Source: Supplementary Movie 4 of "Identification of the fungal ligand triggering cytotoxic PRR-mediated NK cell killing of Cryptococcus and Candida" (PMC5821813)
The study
The authors work with YT cells, a human natural killer (NK) cell line, and primary NK cells. They test whether β-1,3-glucan, a fungal cell-wall sugar polymer, acts on NK cells through the activating receptor NKp30, and what the cells' cytotoxic granules do.

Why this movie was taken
It is a receptor-blocking condition. YT cells expressing MAP4-GFP (a microtubule-associated protein, green) were loaded with Lysotracker Red (granules, red; overlap with green looks yellow to orange). They were treated for 30 min with 1C01 (12.5 µg/ml), a monoclonal antibody to NKp30 known from earlier work to block recognition of fungi. Polystyrene beads conjugated with β-1,3-glucan were then added. Single panel, colour over what appears to be a transmitted-light image. One frame per 15 s, played at 5 frames/s; total 2 h 32 min. About half the frames appear to be duplicates. Scale bar 30 µm; no printed clock.

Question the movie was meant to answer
How are the granules in a YT cell distributed relative to a β-1,3-glucan bead over time when the cells have been treated with the NKp30 antibody?

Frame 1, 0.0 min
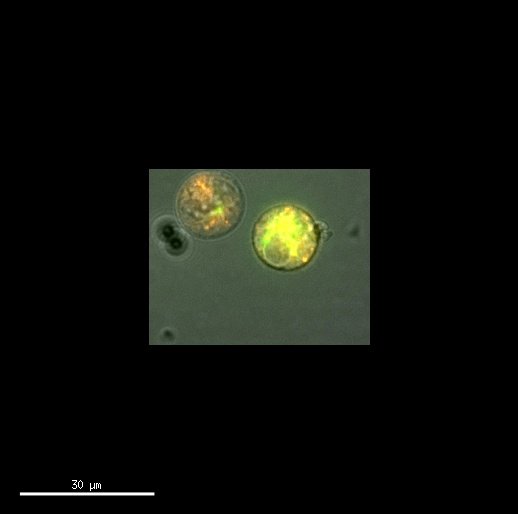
YT cells are human NK-line killers that store perforin and granzymes in acidic, lysosome-related granules, which Lysotracker marks here. In NK cells generally, an activating receptor that binds its target signals the granules to travel along microtubules toward the centrosome, and the centrosome with its granules then turns toward the contact, so that secretion is aimed at the target. MAP4-GFP decorates those microtubule tracks. Here the target is reduced to β-1,3-glucan on a bead, and the antibody 1C01 occupies NKp30. The test is whether granules still gather on the bead side when that receptor is blocked.

At the start, two rounded, unspread cells about 15 µm across differ strongly in MAP4-GFP. The dimmer cell lies next to a pair of beads, close enough to be touching, though one image cannot prove adhesion. Its granules are scattered in several clusters, including some far from the beads, and its brightest MAP4-GFP patch, possibly near the centrosome, lies away from them. This cell therefore shows no clear polarization yet. The brighter cell has no bead beside it. Its granules and MAP4-GFP overlap in a broad central mass around a clear round compartment, probably a vacuole or the nucleus, with further granules at the periphery. A small knobbly protrusion or attached fragment sits on its surface.

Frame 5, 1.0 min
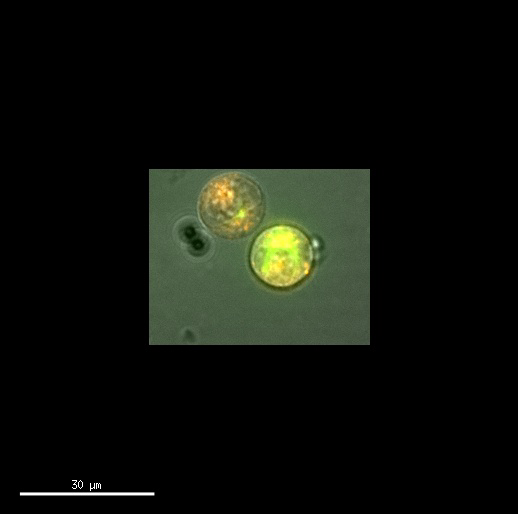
The dimmer cell does not polarize its granules toward the beads in this first minute. Its main Lysotracker cluster sits on one flank, roughly at right angles to the bead direction, and its MAP4-GFP focus, possibly near the centrosome, still lies away from the beads. The lower granules now sit mostly beside that focus, although a small rotation or focus change could do this as easily as microtubule transport. The cell and beads keep the same spacing, but nearby debris shifts with them, so this common drift does not show adhesion.

The brighter cell moves about 7 µm relative to them and almost reaches the dimmer cell. It stays round with no visible leading edge, so it was probably carried or rolled rather than crawling. Inside it, MAP4-GFP resolves into two arms flanking the round compartment, and granule signal now overlies that compartment. Because its surface attachment also changes appearance, rotation or a different optical plane is likelier than true reorganization. It still has no bead contact, so its granule pattern does not test the block.

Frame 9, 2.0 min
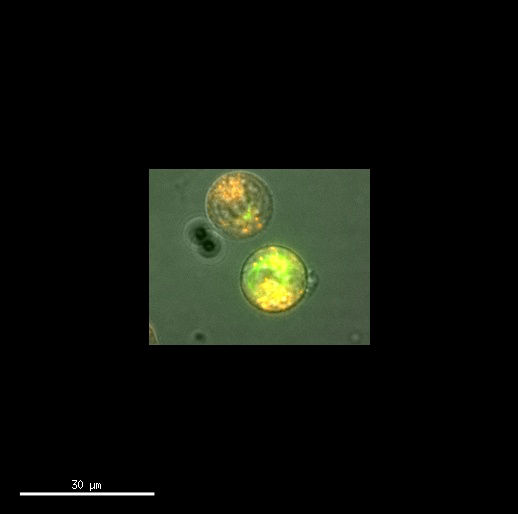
The dimmer cell still does not gather its granules against the beads. One Lysotracker cluster and the separate granules around the MAP4-GFP focus lie on opposite flanks, each roughly at right angles to the bead direction. Few granules lie at the bead-facing edge. This fits NKp30 blockade, but two minutes is too early to exclude slow polarization. The beads stay beside the cell while both drift with the debris, so adhesion remains unproven.

The brighter cell moves about 6 µm relative to that drift, reopening the gap with the dimmer cell, so the two formed no lasting conjugate. It stays round, again suggesting passive motion. Its MAP4-GFP now forms an arc around a dark compartment, probably the nucleus, and a dense Lysotracker mass fills the pole away from the dimmer cell and beads. Its rim also sharpens, so rotation or settling into focus probably contributes; bead-directed transport is not indicated.

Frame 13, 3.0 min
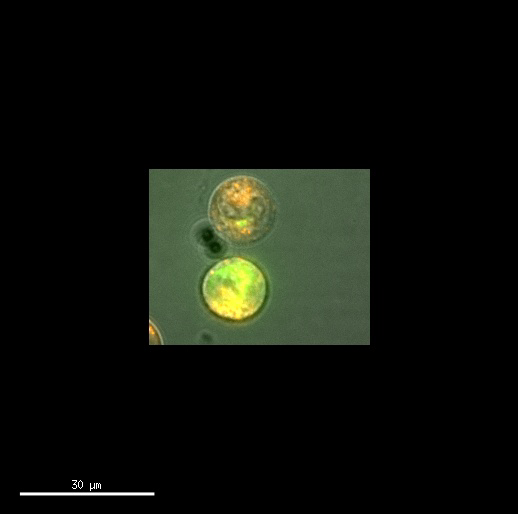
The dimmer cell appears to turn as a unit rather than transport its granules. Its upper Lysotracker cluster, its MAP4-GFP focus and the granules beside that focus all swing the same way, keeping roughly the same arrangement on opposite sides of the cell. This brings the focus closer to the bead direction but moves the main cluster away, whereas directed polarization should draw both to the contact. The cell also closes about 1 µm on the beads beyond the common drift and now seems to touch them, though neither adhesion nor a tug on the beads is evident.

The brighter cell travels about 10 µm relative to the beads and stops just short of them, remaining round with no leading edge, so it was probably carried. It arrives with its dense granule mass at the opposite pole and MAP4-GFP nearer the beads. Its surface attachment disappears from view, by detachment, rotation or defocus. It is now close enough to become a second test of the NKp30 block, with this polarity as its starting point.

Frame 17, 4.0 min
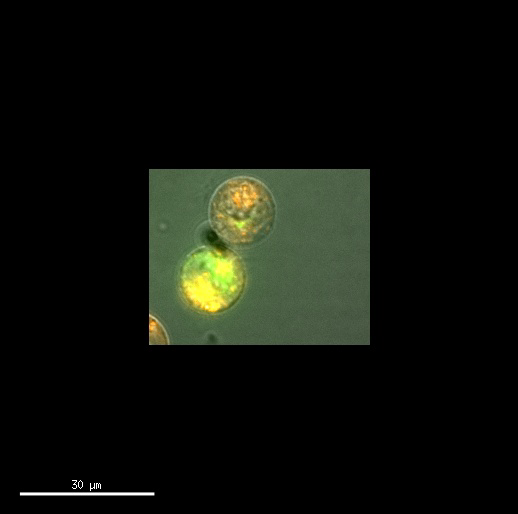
The brighter cell now makes apparent contact with the β-1,3-glucan beads, so one bead lies wedged between the two YT cells. It shifts about 6 µm relative to the beads while staying round, again suggesting passive motion. Its dense Lysotracker mass remains at the pole opposite the beads, but a smaller granule cluster becomes clear within the bead-facing half, with a few granules at the edge beneath the bead. That cluster emerges within 30 s, just as the dark rim vanishes and the granules sharpen, so settling into focus or rotation explains it better than newly directed transport. The cell's granules are thus split, not gathered on the bead.

The dimmer cell moves roughly another 1 µm closer to the beads, now overlapping them at its edge. Its main cluster still occupies the far side, and its lower granules look more dispersed around a persistent MAP4-GFP focus. Neither cell shows clear polarization, consistent with NKp30 blockade, but the brighter cell's contact is under a minute old.

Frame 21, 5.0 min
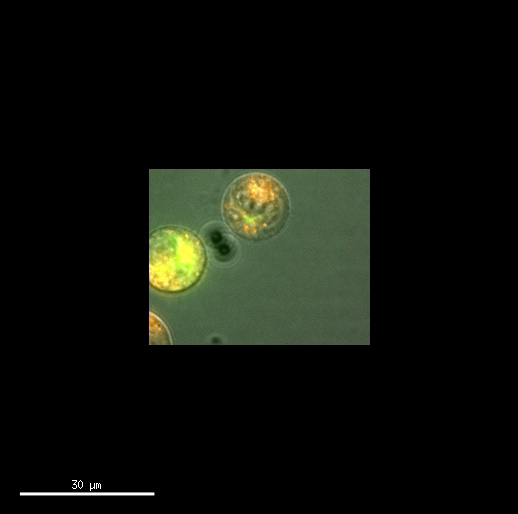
Neither YT cell holds on to the β-1,3-glucan beads. The brighter cell slides off first, travelling about 12 µm around and away from them, and the dimmer cell then pulls back about 2 µm within 30 s. Both beads now lie clear of both cells, still paired and moving with the debris, so the touching of the past two minutes was brief contact or optical overlap, not firm adhesion. Weak engagement fits NKp30 blockade, but passive drift alone could separate unattached cells.

The dimmer cell keeps its main granule cluster far from the beads. Its MAP4-GFP focus, now showing short arms, and some smaller granules turn toward the bead side, but this happens as the cell jumps, so rotation or refocus is likelier than directed transport.

The brighter cell shows more overlapping Lysotracker and MAP4-GFP in its bead-facing half, yet retains a large opposite mass. Because it has moved, lost contact and partly left view, this does not show polarization.

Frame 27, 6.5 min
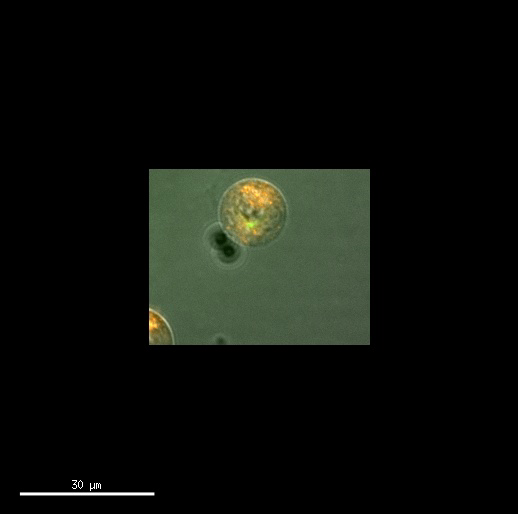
The dimmer YT cell meets the β-1,3-glucan beads again without gathering its granules toward them. It backs off to nearly 2 µm by about 5.5 min, then closes that gap over the next minute and now overlaps the beads' edge, so the separation in my last note was temporary. The beads stay paired and keep drifting with the debris. The round cell shows no protrusion, so it was probably carried there; neither capture nor adhesion is shown.

Its main Lysotracker cluster remains on the side away from the beads. The MAP4-GFP focus stays in the bead-side half but off the direct line to them, with few granules around it. In NK cells generally, granules converge on the centrosome before or during its turn to the target. If this focus is the centrosome, most granules have not converged, consistent with NKp30 blockade, though this renewed contact is well under a minute old.

The brighter cell drifts out of view, ending its usefulness as a second test for now.

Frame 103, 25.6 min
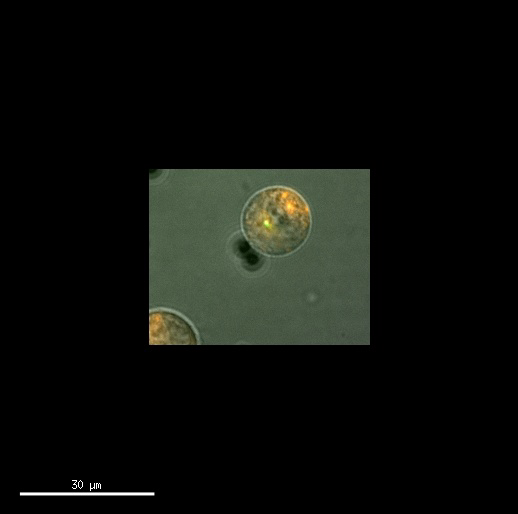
The dimmer YT cell stays beside the β-1,3-glucan beads for about 19 min without gathering its main granule mass there. Between about 10 and 26 min its MAP4-GFP focus swings gradually across the bead direction, lining up with it near 18–22 min and then passing beyond. The main Lysotracker cluster turns the same way and ends up almost directly opposite the beads. A shared rotation explains this better than centrosome docking, because the focus never nears the bead-side membrane, where granules remain sparse.

The beads keep their position on the cell's edge rather than orbiting with its contents, so either the interior turns beneath a stationary surface or the cell rolls without gripping them. A neighbouring cell drifts with them too, so stable spacing alone does not prove adhesion. A third cell passes close by and leaves without a lasting conjugate.

The absence of polarization is not yet strong evidence for NKp30 blockade. In the paper's companion recordings, granules reach the bead side only after about 25–35 min in an isotype-treated YT cell and about 40–55 min in an untreated one, so this cell is still within the normal delay.

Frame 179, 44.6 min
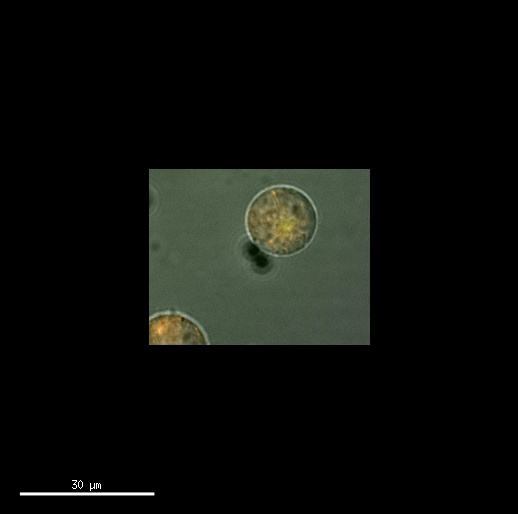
The YT cell's contents turn sharply and bring diffuse Lysotracker signal toward the β-1,3-glucan beads, without docking there. The MAP4-GFP focus stays near the bead direction from about 28 to 36 min, then swings about 70° past it in about 1.5 min, moving back to near the cell centre. The main Lysotracker cluster swings the same way, from almost opposite the beads to roughly side-on by 38 min. By 40–44 min the bead-facing half holds nearly twice the Lysotracker signal of the other half, but it is spread through the cytoplasm, not packed at the contact. The beads barely shift around the edge, so rotation remains likelier than centrosome docking.

Near 29 min the cell sits about 2 µm farther from the beads and is back against them by 31.5 min, which argues against firm adhesion.

From about 35.5 min the bright granule cluster fades and spreads just as the contents turn, so tilting or refocus probably explains much of it; the dimming alone does not show degranulation. The focus opens into a radial array, with granules strung in a line between it and the far edge, probably along microtubules. The lack of docking fits NKp30 blockade, but intermittent contact weakens the test.

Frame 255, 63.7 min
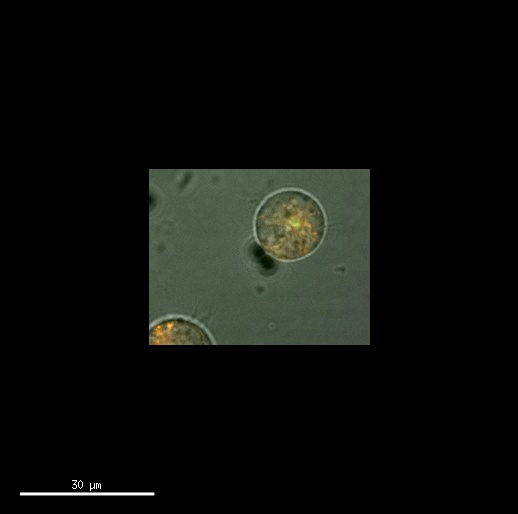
The YT cell begins to gather granules around its probable centrosome, but does not bring either to the β-1,3-glucan beads. Lysotracker signal close around the MAP4-GFP focus is now about twice that in the rest of the cell and forms a loose halo, whereas half an hour earlier the two levels were nearly equal. Many granules still lie elsewhere. Meanwhile the focus shifts from just bead-side of the cell centre to about 1–2 µm beyond it, then stays on the far side.

The bead-side excess of granules in my last note fades by about 52–54 min. A loose patch sits toward the bead-facing edge at about 54–57 min and then disperses. Because the focus does not follow that patch, it looks more like rotation, a focal change or scattered local movement than delivery to a synapse.

The cell moves 1–2 µm back and forth against the beads, overlapping them near 60 min, while both drift with the neighbouring cell. The association is therefore prolonged but loose. An hour without stable polarization fits NKp30 blockade, because an untreated YT cell in the paper's companion recording has granules at its bead by then, though poor contact could also explain it.

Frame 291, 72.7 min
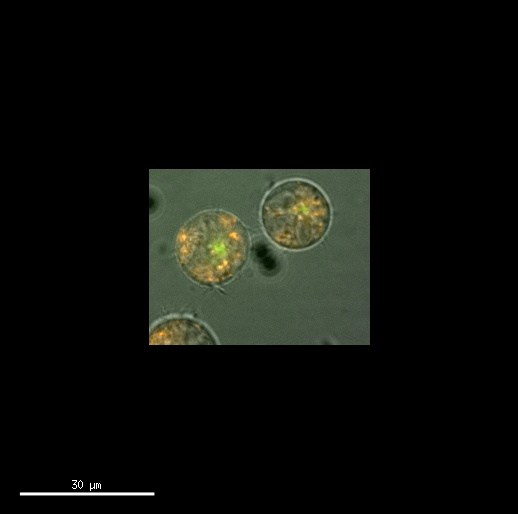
The original YT cell still directs neither its microtubule focus nor most of its granules to the β-1,3-glucan beads, and it then lets go of them. The MAP4-GFP focus stays on the far side, ending nearly 2 µm beyond the cell centre. From about 68 min, the sharper Lysotracker granules sit mainly around and beyond it, although a smaller patch remains near the bead-facing edge. Between 71.2 and 72.7 min, the cell moves about 2 µm off the beads while they hardly shift, which supports the loose, non-adhesive association I described earlier.

A brighter, rounded cell enters the field and travels about 12 µm in those 90 seconds, stopping close beside the beads. It has fine surface projections but no leading edge, so passive transport is likely; its arrival may have displaced the first cell. Its focus lies slightly bead-side of centre, but its granules are spread around the periphery, including the opposite edge. It has only just arrived, so this is its starting arrangement, not yet a test of the NKp30 block.

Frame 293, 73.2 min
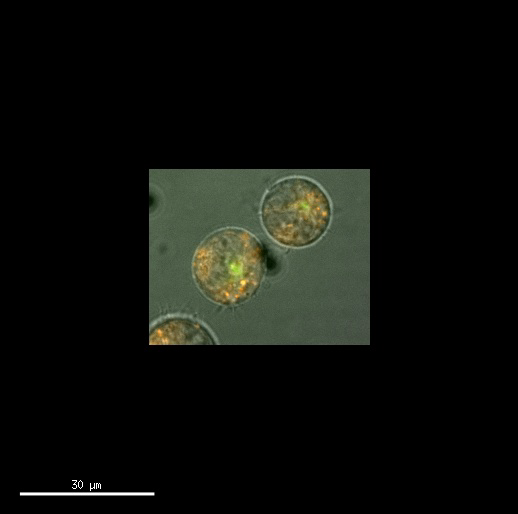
The newly arrived YT cell now makes apparent contact with the β-1,3-glucan beads and begins a new test of the NKp30 block. It shifts about 5 µm within 30 s, so its edge now overlaps one bead. The beads barely move, and the cell stays round with no leading edge, so passive transport again seems likelier than crawling. Its fine projections lie mainly away from the beads, giving no sign that they pulled it in.

Its MAP4-GFP focus travels with the cell, remaining only about 1–1.5 µm bead-side of centre. The brightest Lysotracker granules are roughly side-on to the beads, with others at the opposite edge. A dimmer patch now appears beneath the overlapped bead, but its rapid appearance during the jump favours rotation or refocus over directed transport. This contact is too recent to judge blockade.

The original cell stays off the beads, its MAP4-GFP focus and brightest granules still on the far side.

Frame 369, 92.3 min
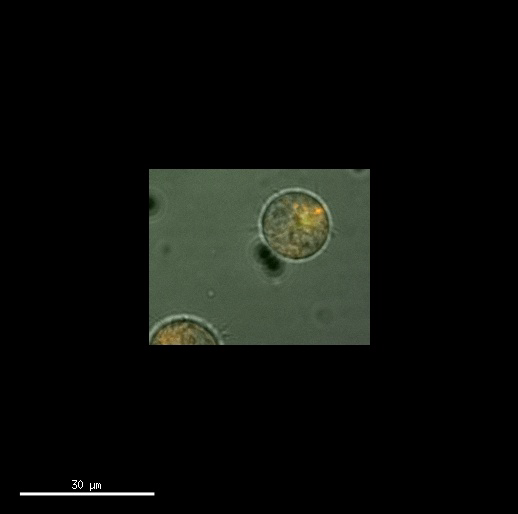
The original YT cell returns to the β-1,3-glucan beads but keeps its secretory machinery on the opposite side. It is back against them by about 80 min, off again by about 2 µm near 84 and 88 min, and touching at 86 and 92.3 min, so the contact remains loose.

Its MAP4-GFP focus turns diffuse from about 82 min, probably through tilt or defocus, but stays beyond the cell centre, more than 2 µm away from the beads by 92 min. From 86 min the brightest Lysotracker granules lie beside that focus near the far edge, with only dim signal facing the beads. Partial convergence around the centrosome continues, but bead-directed polarization is absent, again fitting NKp30 blockade or poor engagement.

Two other cells meet the beads only briefly. The newly arrived cell slides around them and leaves by 74.5 min, after about a minute. A different cell, already entering the field as that one leaves, waits nearby for about 10 min, touches the beads from about 84.5 to 86 min, then slides off. Its granules ring a near-central MAP4-GFP focus before it touches a bead and stay there afterwards, so this clustering did not require the bead.

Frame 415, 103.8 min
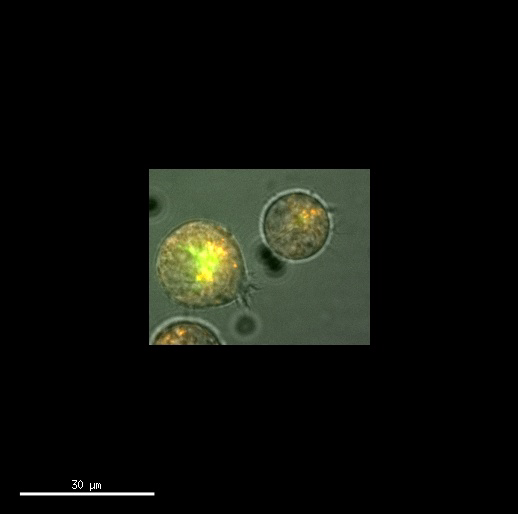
The original YT cell gathers granules more tightly around its microtubule focus without turning that focus toward the β-1,3-glucan beads. MAP4-GFP sharpens into a compact, aster-like focus at about 96–98 min, probably the centrosome, then blurs again, so the diffuse look in my last note was probably tilt or defocus. Lysotracker signal around it is now about three times that elsewhere in the cell, leaving little bright signal facing the beads; the focus stays about 2 µm past the cell centre.

In NK cells generally, granule convergence and centrosome polarization are separable: convergence needs neither PI3K signalling nor commitment to killing (PMC9088006). Convergence without polarization, during about 11 min of apparently sustained contact, fits NKp30 blockade, though weak engagement remains possible.

A larger cell with strong MAP4-GFP arrives between about 102 and 103.8 min. Its microtubule mass and granules sit near the centre and toward the beads, but about 3 µm still separates it from them, so this is a starting arrangement rather than a response. It tapers toward a tuft of projections that lies on its leading side as it enters, which argues against a trailing uropod. The tuft does not touch the beads.

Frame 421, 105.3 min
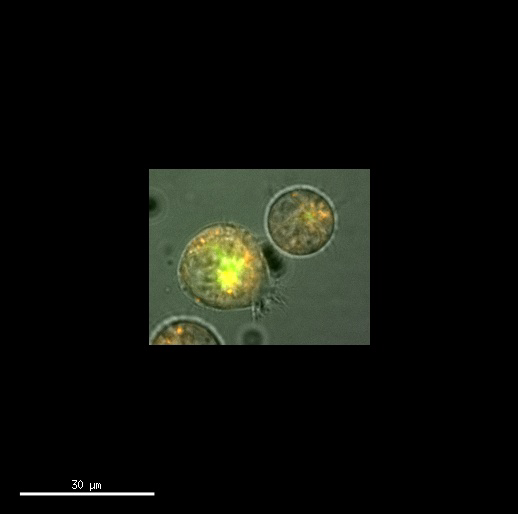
The larger YT cell reaches the β-1,3-glucan beads and starts a new test of the NKp30 block, leaving the pair wedged between it and the original cell. It covers about 4 µm and closes the gap by about 105 min, while the beads hardly shift. Its tuft fans into many fine projections beside the contact, still on the advancing side. They could be exploratory filopodia, but they do not clearly grip the beads.

Its MAP4-GFP mass stays only about 1 µm bead-side of centre, with its brightest granule-rich part off the bead axis. A granule patch lies near the bead-facing side, but it was already there before contact, and peripheral granules become visible on the far side. Slight rotation or refocus explains this better than a synaptic response within 30 s.

The original cell keeps its focus about 2 µm beyond centre with granules around and past it, still unpolarized.

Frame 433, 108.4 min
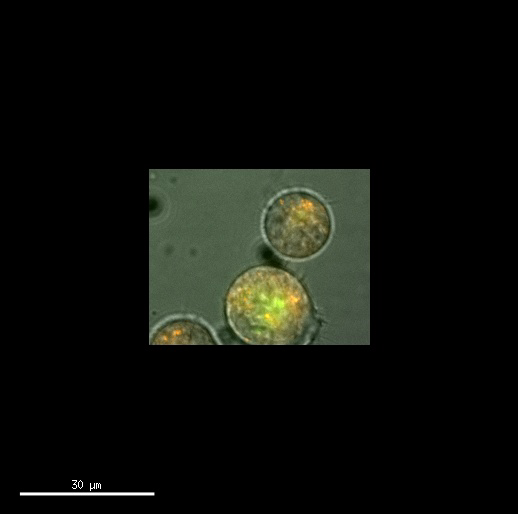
The larger YT cell keeps contact with the β-1,3-glucan beads for about 3 min but does not reorient toward them. It creeps first, then shifts about 7 µm after 107.9 min, sliding roughly a quarter-turn around the beads. They stay beside the original cell, suggesting the larger cell has no firm grip. The move is toward its projection tuft, but the final jump is too fast for ordinary crawling, so passive motion probably dominates.

The side patch of Lysotracker granules, which faced the beads before the slide, now lies roughly at right angles to them. The patch did not follow its target, supporting my view that its position predated contact. The MAP4-GFP mass dims and breaks into patches near the cell centre as the cell's outline sharpens; tilt or refocus is likelier than microtubule disassembly.

The original cell's granules collect just beyond its blurred focus, still about 2 µm past centre. Both cells fit NKp30 blockade, though the larger cell's contact is short and mobile.

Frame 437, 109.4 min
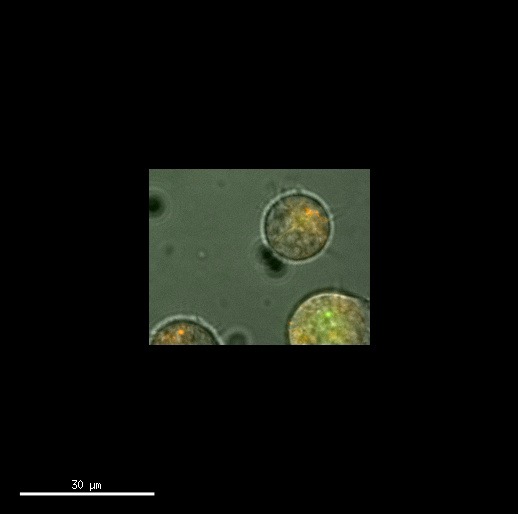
The larger YT cell leaves the β-1,3-glucan beads, ending its contact after about 3.5–4 min. It loses overlap by about 108.5–109 min, then jumps roughly 10 µm within 30 s, leaving a gap of about 7 µm, while the beads barely move. It travels toward a clear, granule-poor bulge bearing fine projections. The bulge suggests some active protrusion, but the speed still points to passive transport. Its MAP4-GFP sharpens to a compact spot, possibly the centrosome, on the side nearer the beads but well inside the cell. This appears only after departure and granules do not gather at the bead-facing edge, so rotation or refocus is likelier than polarization.

The original cell stays against the beads, with its main granule cluster directly opposite them and extending toward the far edge. A fine strand, probably a microtubule bundle and similar to strands seen in this cell over the past 15 min, runs from near its still far-side focus toward the beads. Microtubules therefore probably reach the bead side without granules accumulating there. This fits NKp30 blockade, or weak engagement, better than missing tracks.

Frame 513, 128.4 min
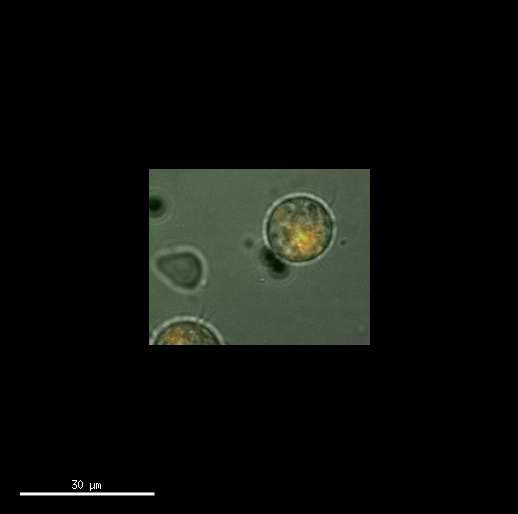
The original YT cell now brings its microtubule focus and granules partly to the β-1,3-glucan side, its clearest joint shift so far, but does not dock them there. Until about 122 min the compact MAP4-GFP focus, probably the centrosome, stays about 1–2 µm past the cell centre, with most Lysotracker granules around or beyond it. It then swings round by about 80° within about 2 min and ends about 1 µm bead-side of centre. The granules move with it and ring it closely, so the bead-facing half holds about twice the Lysotracker signal of the other half, apart from a dim patch across the cell.

The focus still lies well off the direct line to the beads and several micrometres from the contact. Early, weak polarization is possible, perhaps through incomplete blockade or another receptor. The joint swing resembles the earlier rotations that carried the focus past the bead direction, so I favour rotation. The beads stay at the cell's edge without orbiting with its contents, as before.

The larger cell is out of view by about 110.5 min.

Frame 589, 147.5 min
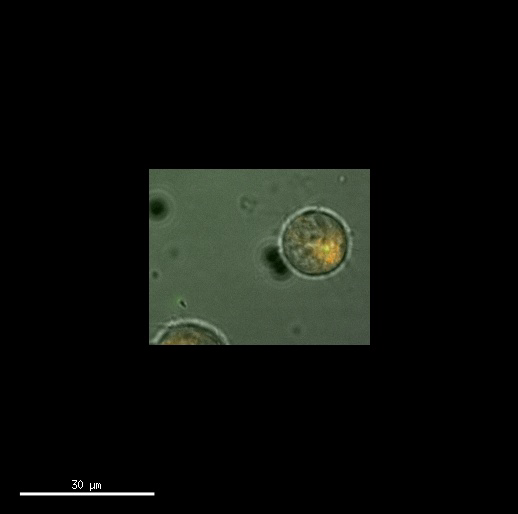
The YT cell loses the partial bead-side position of its secretory machinery, ending with its microtubule focus and granules on the side away from the β-1,3-glucan beads. The MAP4-GFP focus drifts back through the cell centre between about 130 and 138 min and lies about 1.5 µm beyond it at 147.5 min, with Lysotracker granules still clustered around it and toward the far edge. This weakens the early-polarization option in my last note, because a developing synapse should hold the centrosome near its target.

The cell also backs away, opening a gap of 2–3 µm that lasts from about 134 to 145 min, and touches a bead again only at about 146 min. It returns at a different angle, so its movement around the beads accounts for part of the changed polarity. Its fine projections do not visibly grip them.

Granules thus appear able to stay converged on the probable centrosome without touching a bead or being aimed at one. That fits NKp30 blockade, although such intermittent contact could itself prevent a sustained signal.

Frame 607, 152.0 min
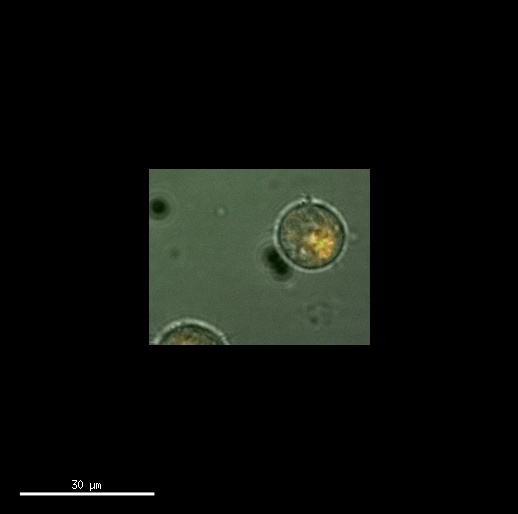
The YT cell ends the movie without aiming its secretory machinery at the β-1,3-glucan beads. Lysotracker granules stay tightly gathered around the MAP4-GFP focus, with some reaching toward the cell centre and others toward the edge, while the bead-facing rim remains granule-poor. The cell slips about 2 µm around the beads, mostly by 148.2 min, then rocks against them while they stay in place. This changes its angle to them, so the focus is now nearly side-on and only about 0.5 µm beyond centre; it has not travelled to the contact. Fine curved strands, probably microtubules, extend through the granule-poor half, so the network looks intact.

Over 2.5 h, granules converged on the probable centrosome without durable targeting to the beads. This fits NKp30 blockade preventing polarization while sparing convergence. The convergence is probably not a response to glucan, because granules also gather around the focus, away from the bead, in a YT cell beside unconjugated beads in the paper's companion recording. Loose contact could also explain the missing polarization, or be another result of blocking NKp30.

